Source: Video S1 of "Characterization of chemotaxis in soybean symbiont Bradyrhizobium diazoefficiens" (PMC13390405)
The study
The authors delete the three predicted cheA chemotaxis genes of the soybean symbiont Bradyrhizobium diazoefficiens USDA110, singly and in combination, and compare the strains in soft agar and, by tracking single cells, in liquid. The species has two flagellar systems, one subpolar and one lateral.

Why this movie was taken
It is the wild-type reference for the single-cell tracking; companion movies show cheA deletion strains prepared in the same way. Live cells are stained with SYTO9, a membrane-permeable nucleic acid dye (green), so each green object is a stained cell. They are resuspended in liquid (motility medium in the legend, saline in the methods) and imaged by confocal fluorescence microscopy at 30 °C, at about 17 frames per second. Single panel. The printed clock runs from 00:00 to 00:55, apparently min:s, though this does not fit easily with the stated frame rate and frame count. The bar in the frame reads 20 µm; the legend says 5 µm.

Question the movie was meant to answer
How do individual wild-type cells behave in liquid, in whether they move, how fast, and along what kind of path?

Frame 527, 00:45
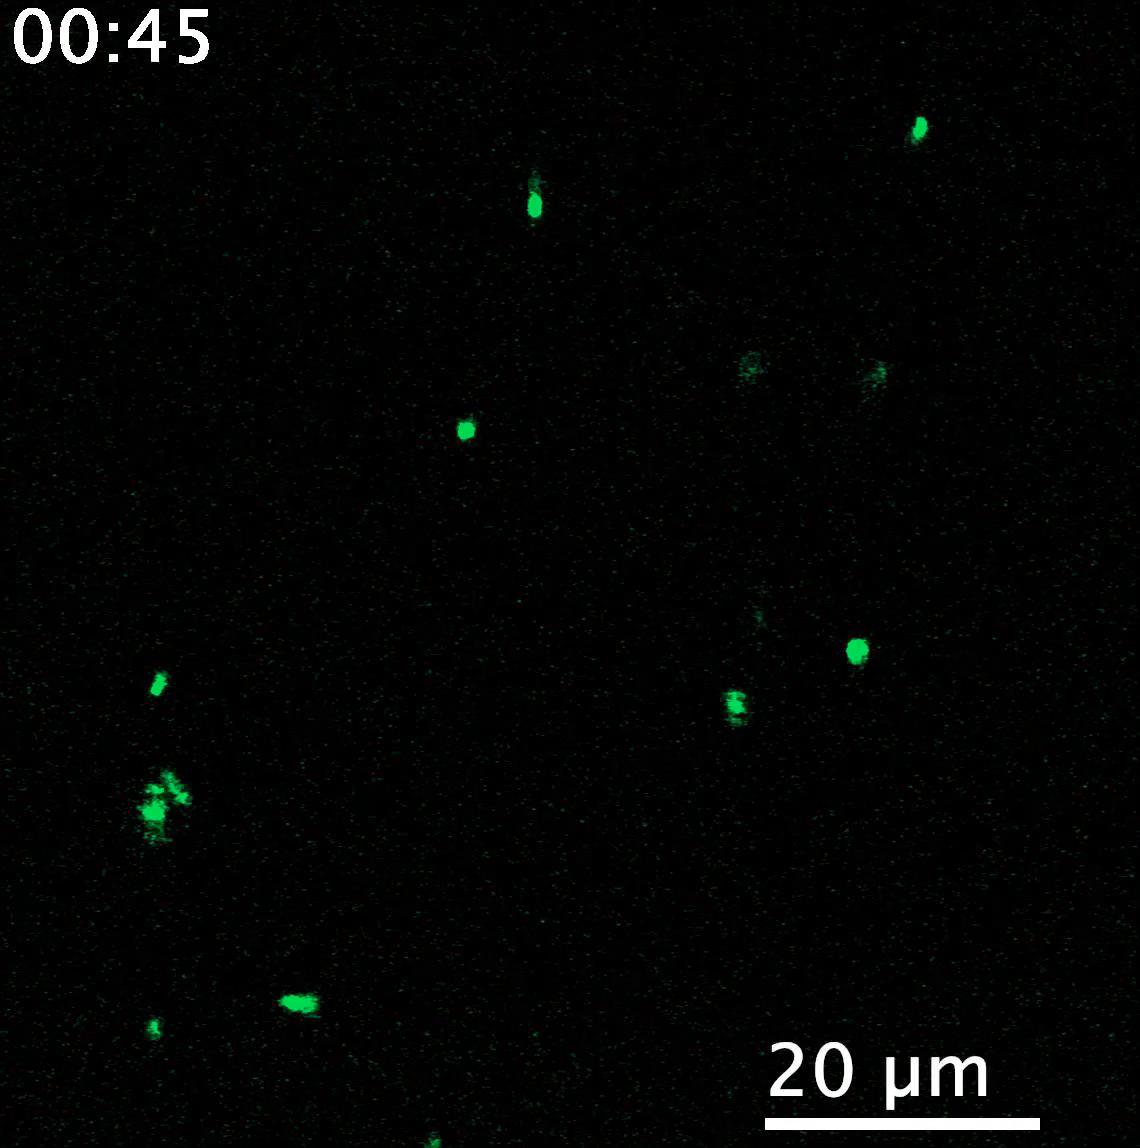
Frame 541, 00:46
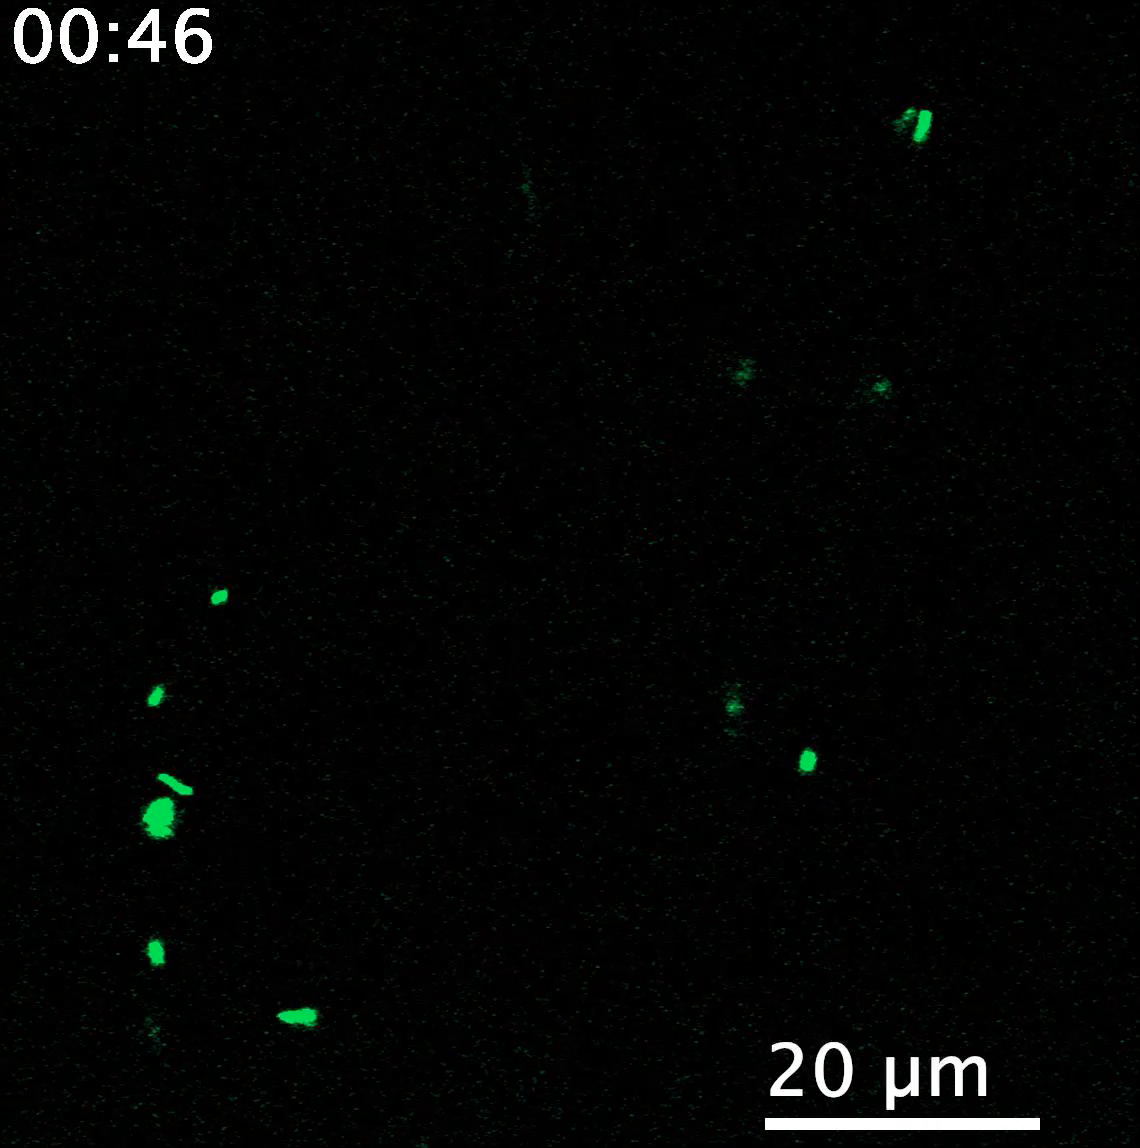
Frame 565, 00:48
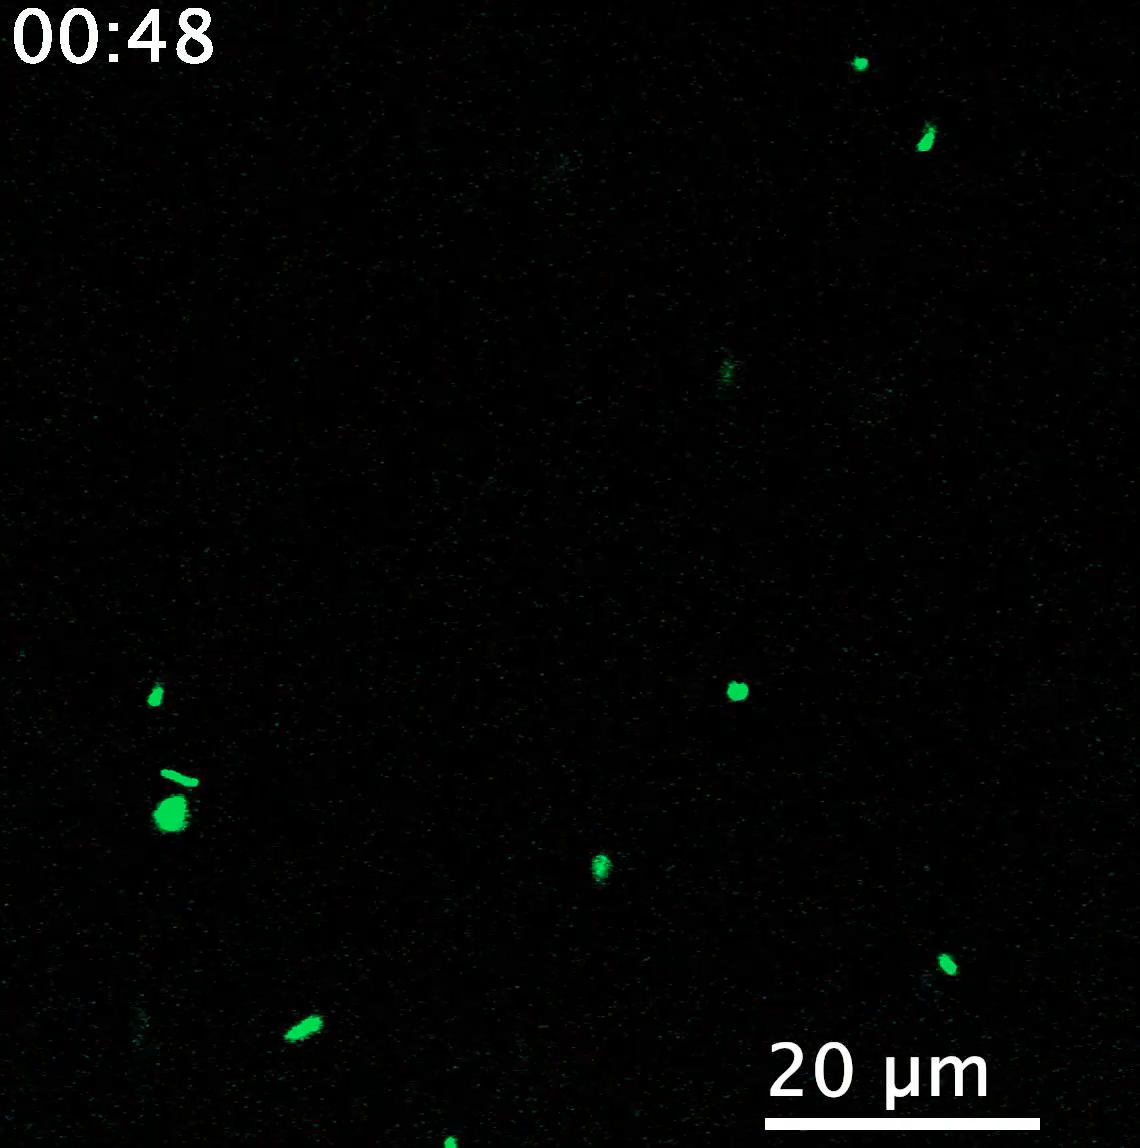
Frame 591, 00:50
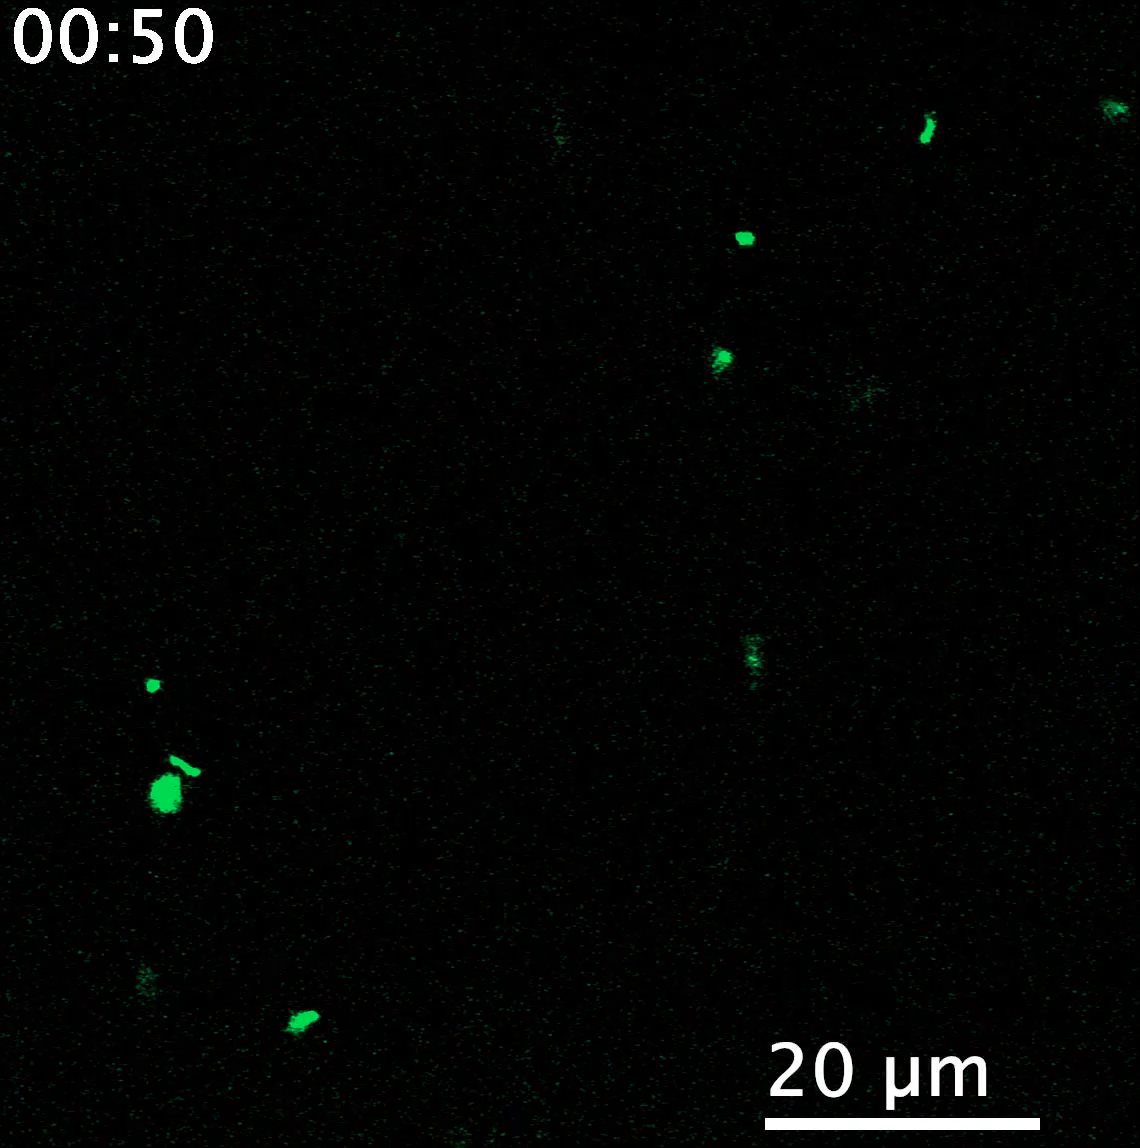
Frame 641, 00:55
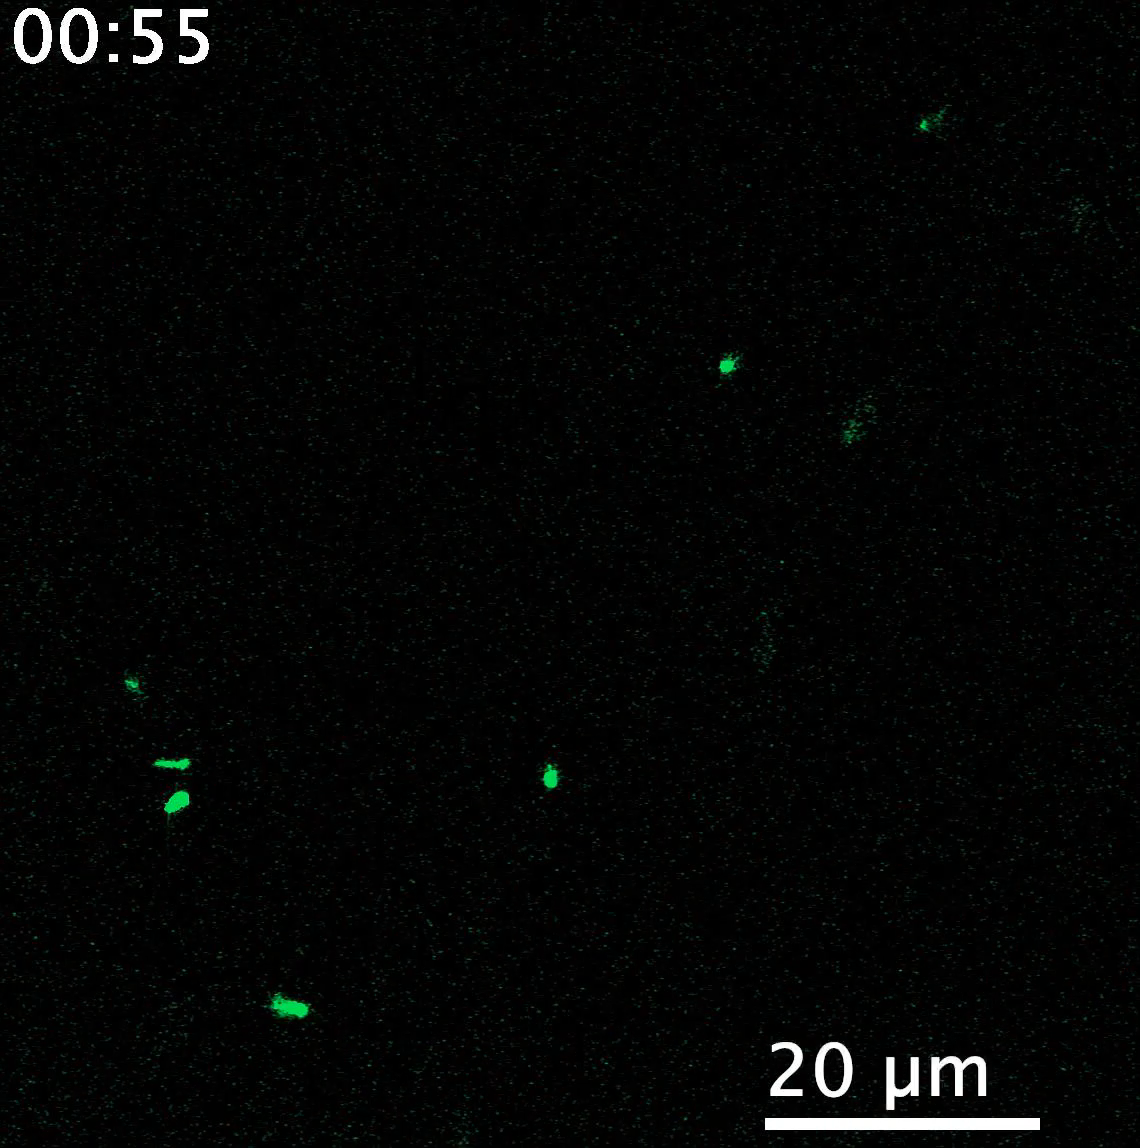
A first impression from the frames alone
A swimmer turns sharply at 70–90° with a bent-looking body, then pauses and leaves in another direction. Seen: at frame 622 the cell has a boomerang-like profile. The notes track about 14 µm in, a 70–90° turn, about 9 µm out, a hold within about 1 µm, then a new heading. Established: earlier tracking reported mainly run–reverse direction changes in liquid for this species, so a clean lateral turn is less expected. Inference: this could be a flick, competition between the subpolar and lateral systems, or a brief motor stop. The bend could be a real body or hook kink, or one scan recording two headings of a turning rod.

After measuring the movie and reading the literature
Sharp turn is probably two cells crossing
What looked like one bacterium bending and turning sharply is probably two bacteria whose paths cross, because the bent shape is two cell-sized lobes and a second faint spot is visible just before and just after it.

The report was of a wild-type swimmer that bends like a boomerang, turns sharply, pauses and leaves. The corner is in the pixels, but it probably does not belong to one cell. This is one event in one movie.

First, what stands against that reading. Alternate frames were not available. The supposed second cell is seen at frame 617 but not at 613 or 615, and the first cell at 623 but not afterwards. Dim companions near a moving cell are common: 25 of 88 other cases. If the left arm of the V is not assigned to the second cell, its backward path misses the dim spot by 31-40 px. One body is resolved at 621.

Still, two cells fit best. At frame 619 the V is two short rods meeting at a narrow, dimmer neck, each the size of an ordinary cell. Together they are the longest of 175 moving in-focus shapes in the movie. Running the outgoing path backwards from the left arm, without using the dim spot, lands 7 to 22 px from the spot at frame 617, depending on the fit; a random point has such a peak within 15 px in 0.3% of trials. The incoming cell, carried straight on, lands 11 px from the right arm, and each arm points roughly along its own path. A stationary bright rod shows no ghost at these offsets. So cell A probably leaves down and left, out of focus, while cell B, coming from the upper left, is then followed as if it were A. I put this at 75%.

The pause is weak. The outgoing cell stays within about 0.2 µm for one frame pair while its brightness falls sixfold and partly recovers, so it is moving in depth; the new heading is one step to one dim spot.

Seen: the two lobes, the dim spots, the positions. Untested: contact, deflection, depth, and any flagellar cause.

If it were one turning cell it would not be new. Tracking of this species already describes run-tumble, run-reverse and run-reverse-flick turns, with a slow-down before a flick. The source paper scores angles above 60° as tumbles and plots no turn angles. In the four other movies there was one 60-120° corner, in ΔcheA1, by an unbent cell, among 34 motile tracks. A second false corner here, at frame 231, was a link to a dim neighbour. How often this affects the paper's own tracks was not measured.

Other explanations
1. One cell turning by about 70° (flick or run-tumble). For: with the right lobe as the cell, step length stays at 3.0-3.3 µm per two frames through the corner, and dim companions are common by chance (25 of 88). Against: the left lobe is unexplained and the 621 rod lies at a large angle to its onward path. About 12%.
2. One dividing pair hinged at the septum. For: two lobes with a neck, and no second cell at 613-615. Against: a compact body at 617 and 623, and the spot at 617 would be chance. About 11%.
3. One scan recording two headings. Against: both lobes occupy the same rows (y about 262-290 of 1148), about 1-2 ms of a slow raster at the stated 17 frames/s (inferred). About 2%.
4. Two cells that collide and deflect: a sub-case of the best explanation, not separable.
5. Subpolar-lateral flagellar competition: untested, no flagella are labelled.

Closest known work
PMC4823718 (opened): 121 wild-type B. diazoefficiens cells tracked at 30 frames/s, with run-tumble, run-reverse and run-reverse-flick turns; a slow-down to 2.4 µm/s followed by a flick is described, and false-positive direction changes were removed by eye. Same: a sharp turn with a pause is already known in this species. Different: no bent body or crossing in the passages read. Nothing is left as new if this is one turning cell. PMC13390405 (source, opened): run/tumble scoring only. PMC5435708 (search result, a check, not opened): cell length and turn angle in E. coli. A search for crossing-track errors in bacteria gave no direct match.

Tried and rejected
Fixed ghost as source of the faint spots: rejected. Repeated frames: none among kept frames from 401 on. Three-point fit through the faint spot as a prediction: withdrawn as the main evidence, replaced by the backward extrapolation. First linker, whose gate was too tight for corners: its zero is discarded. A 170° 'turn' at frame 231 is an identity switch onto a dim, nearly stationary cell; a 175° one in ΔcheA1 at frame 453 was not inspected. Low-solidity shapes elsewhere were mainly a few long-lasting objects seen repeatedly.

